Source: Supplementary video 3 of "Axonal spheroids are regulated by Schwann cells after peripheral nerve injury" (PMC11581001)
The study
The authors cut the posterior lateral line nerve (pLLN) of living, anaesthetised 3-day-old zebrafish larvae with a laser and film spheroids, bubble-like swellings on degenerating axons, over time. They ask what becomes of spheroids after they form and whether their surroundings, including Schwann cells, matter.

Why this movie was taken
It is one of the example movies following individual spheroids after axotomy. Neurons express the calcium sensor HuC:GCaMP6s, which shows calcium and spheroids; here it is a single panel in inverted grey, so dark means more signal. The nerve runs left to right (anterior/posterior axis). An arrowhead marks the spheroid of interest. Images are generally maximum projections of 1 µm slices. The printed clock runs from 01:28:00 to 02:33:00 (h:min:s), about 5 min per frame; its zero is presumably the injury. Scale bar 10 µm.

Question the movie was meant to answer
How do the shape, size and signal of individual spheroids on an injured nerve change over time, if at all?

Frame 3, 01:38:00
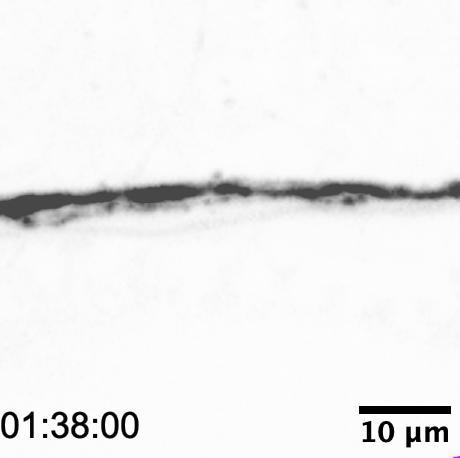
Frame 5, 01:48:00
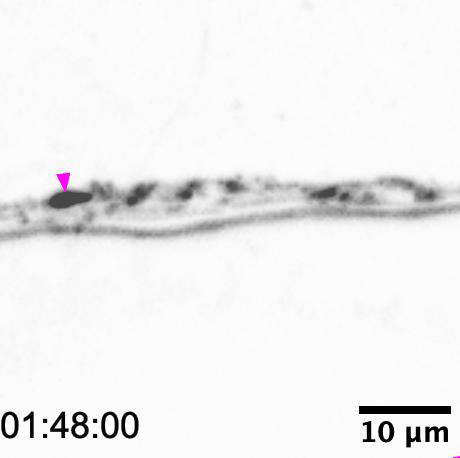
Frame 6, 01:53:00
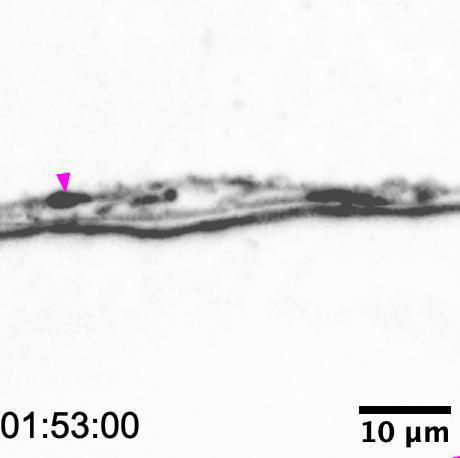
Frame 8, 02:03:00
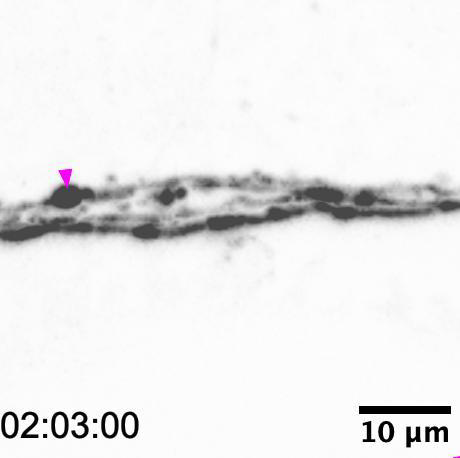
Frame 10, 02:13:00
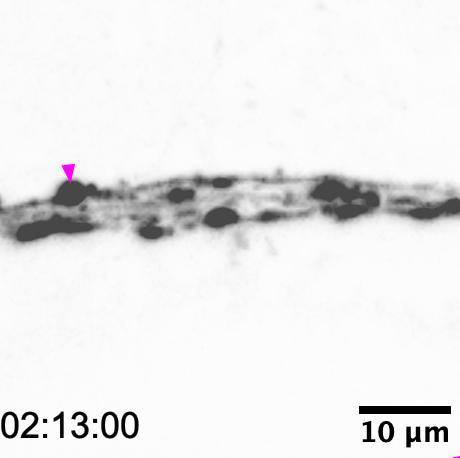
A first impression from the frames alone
An axon with barely visible GCaMP6s signal saturates along its whole length while still smooth, and beads only later. Seen: the axon is barely visible at 01:43, moderate at 01:48, saturated but even at 01:53 and 01:58, and beaded at 02:03. It is its own control: the later saturation shows it held ample sensor, so its faintness at 01:43 probably meant low calcium rather than low expression. Inference: this axon kept calcium under control until at least 01:43, then lost it everywhere within two frames. Whole-length calcium failure comes before shape change by 5-10 minutes. Calpain attack on the cytoskeleton would fit, but the movie shows order, not cause.

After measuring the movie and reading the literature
Calcium floods an injured axon before it beads
In a cut zebrafish nerve, one axon fills with calcium signal along its visible length while still looking smooth and swells into beads 10 to 20 minutes later, an order of events already known from single cultured axons.

After a nerve is cut, the severed part of each axon looks normal for a while and then falls apart. The first reader saw one axon become bright with the calcium sensor while smooth, and bead only later. What cannot be tested here comes first: this movie has no volume marker and no manipulation, so cause, calpain and entry route stay open.

The observation holds for this one axon, or close pair. Away from its neighbours the traced signal was 13-16 units until 01:43, 97 at 01:48 and at the display ceiling at 01:53 and 01:58. Every segment of the visible 50 µm had risen by 01:48. Outline variation was 0.09 in both saturated frames, then 0.17, 0.57 and 0.76 from 02:03. The lead is 10-20 min. Background is constant, the line lies on the same path beforehand, and the upper bundle dims meanwhile, so gain, drift and global focus do not explain it. Scaling beaded profiles down to the dim level shows that full beading before the rise would have been detected, but early swelling would not. 'Calcium before shape change' therefore means before visible beading.

It repeats once clearly in movie 6 and once in movie 7: 3 clear events in 3 recordings, all 10-20 min. Other measurements are less kind. One segment of movie 6 shows no clean rise, the first round in movie 7 is mixed with a lag of 0-10 min, and early in movie 6 beads appear without saturation and fade. I do not claim that every axon or spheroid follows this order. Movie 2 is the same recording as this one.

The best reading is the known late calcium influx that ends the latent phase of Wallerian degeneration. That dimness meant low calcium is supported indirectly, by even DsRed beside dim GCaMP in Fig. 1b and by movie 7, where the nerve goes dark, pale and dark again. Calcium need not be the first failure: in culture, mitochondria stop about 25 min before it enters.

The source paper prints the second half in Fig. 1c, 'calcium transients ... followed by axon perforation', without the onset or a lag. Fig. 6 and Supplementary Figs 1-3 do not add it. The nearest paper opened, PMC8612704, states the same order in single cultured axons with variable onset. Vargas 2015, probably closer still, could not be opened. What is left is a short in vivo lag from three events. The finding is real and ordinary.

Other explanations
1. Focus change or axon moving into the stack: same path, constant background, neighbouring bundle moves the other way in brightness. About 4%.
2. Inflow of sensor instead of calcium: would need a more than 7-fold rise along 50 µm in 5 min; not testable here without DsRed. About 3%.
3. Another neurite overlying the path: a line lies there from frame 1, but two neurites brightening together is possible. About 5%; order unchanged.
4. Slight swelling or microtubule loss before the rise: early swelling is not detectable while the axon is dim. Not excluded; it would weaken 'calcium before shape change' but not the visible order. Mitochondrial arrest precedes calcium influx in culture, so calcium need not be the first failure.

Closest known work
Nearest opened: PMC8612704 (eLife 2021). Single cultured mouse DRG axons: a large second calcium influx 'precedes any obvious change in axonal morphology', then swellings, then fragmentation; onset from under 4 to nearly 10 h in 22 axons. Same order and asynchrony. Differs: culture, and about 100 min from influx to degeneration.
PMC8973397 (opened): cites Adalbert 2012 and Vargas 2015 for a late rise 'throughout the entire distal axon' that precedes degeneration.
PMC7508847 (Sci Rep 2020; opened): introduction states a second global calcium wave just before fragmentation; its own culture data found no obvious wave outside spheroids, unlike this axon.
Vargas 2015 (PMC4642236) could not be opened; likely the closest in vivo precedent, from memory only.
Left as possibly new: only the in vivo lag to beading, 3 events.

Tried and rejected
Travelling front in frame 5: none resolved. Gain, drift, global focus: rejected. Movie 2 as replicate: same recording. First tracing of movies 6 and 7 hit its search limit in many frames; rerun with separate, wider alignment per segment. The clear events held; some pre-rise and late frames still sit at the new limit, where the trace follows older spheroids, so pre-rise brightness there is not used. Width CV does not separate smooth from beaded in movie 6 (0.27-0.35 against 0.40-0.50). Calpain: no test available.

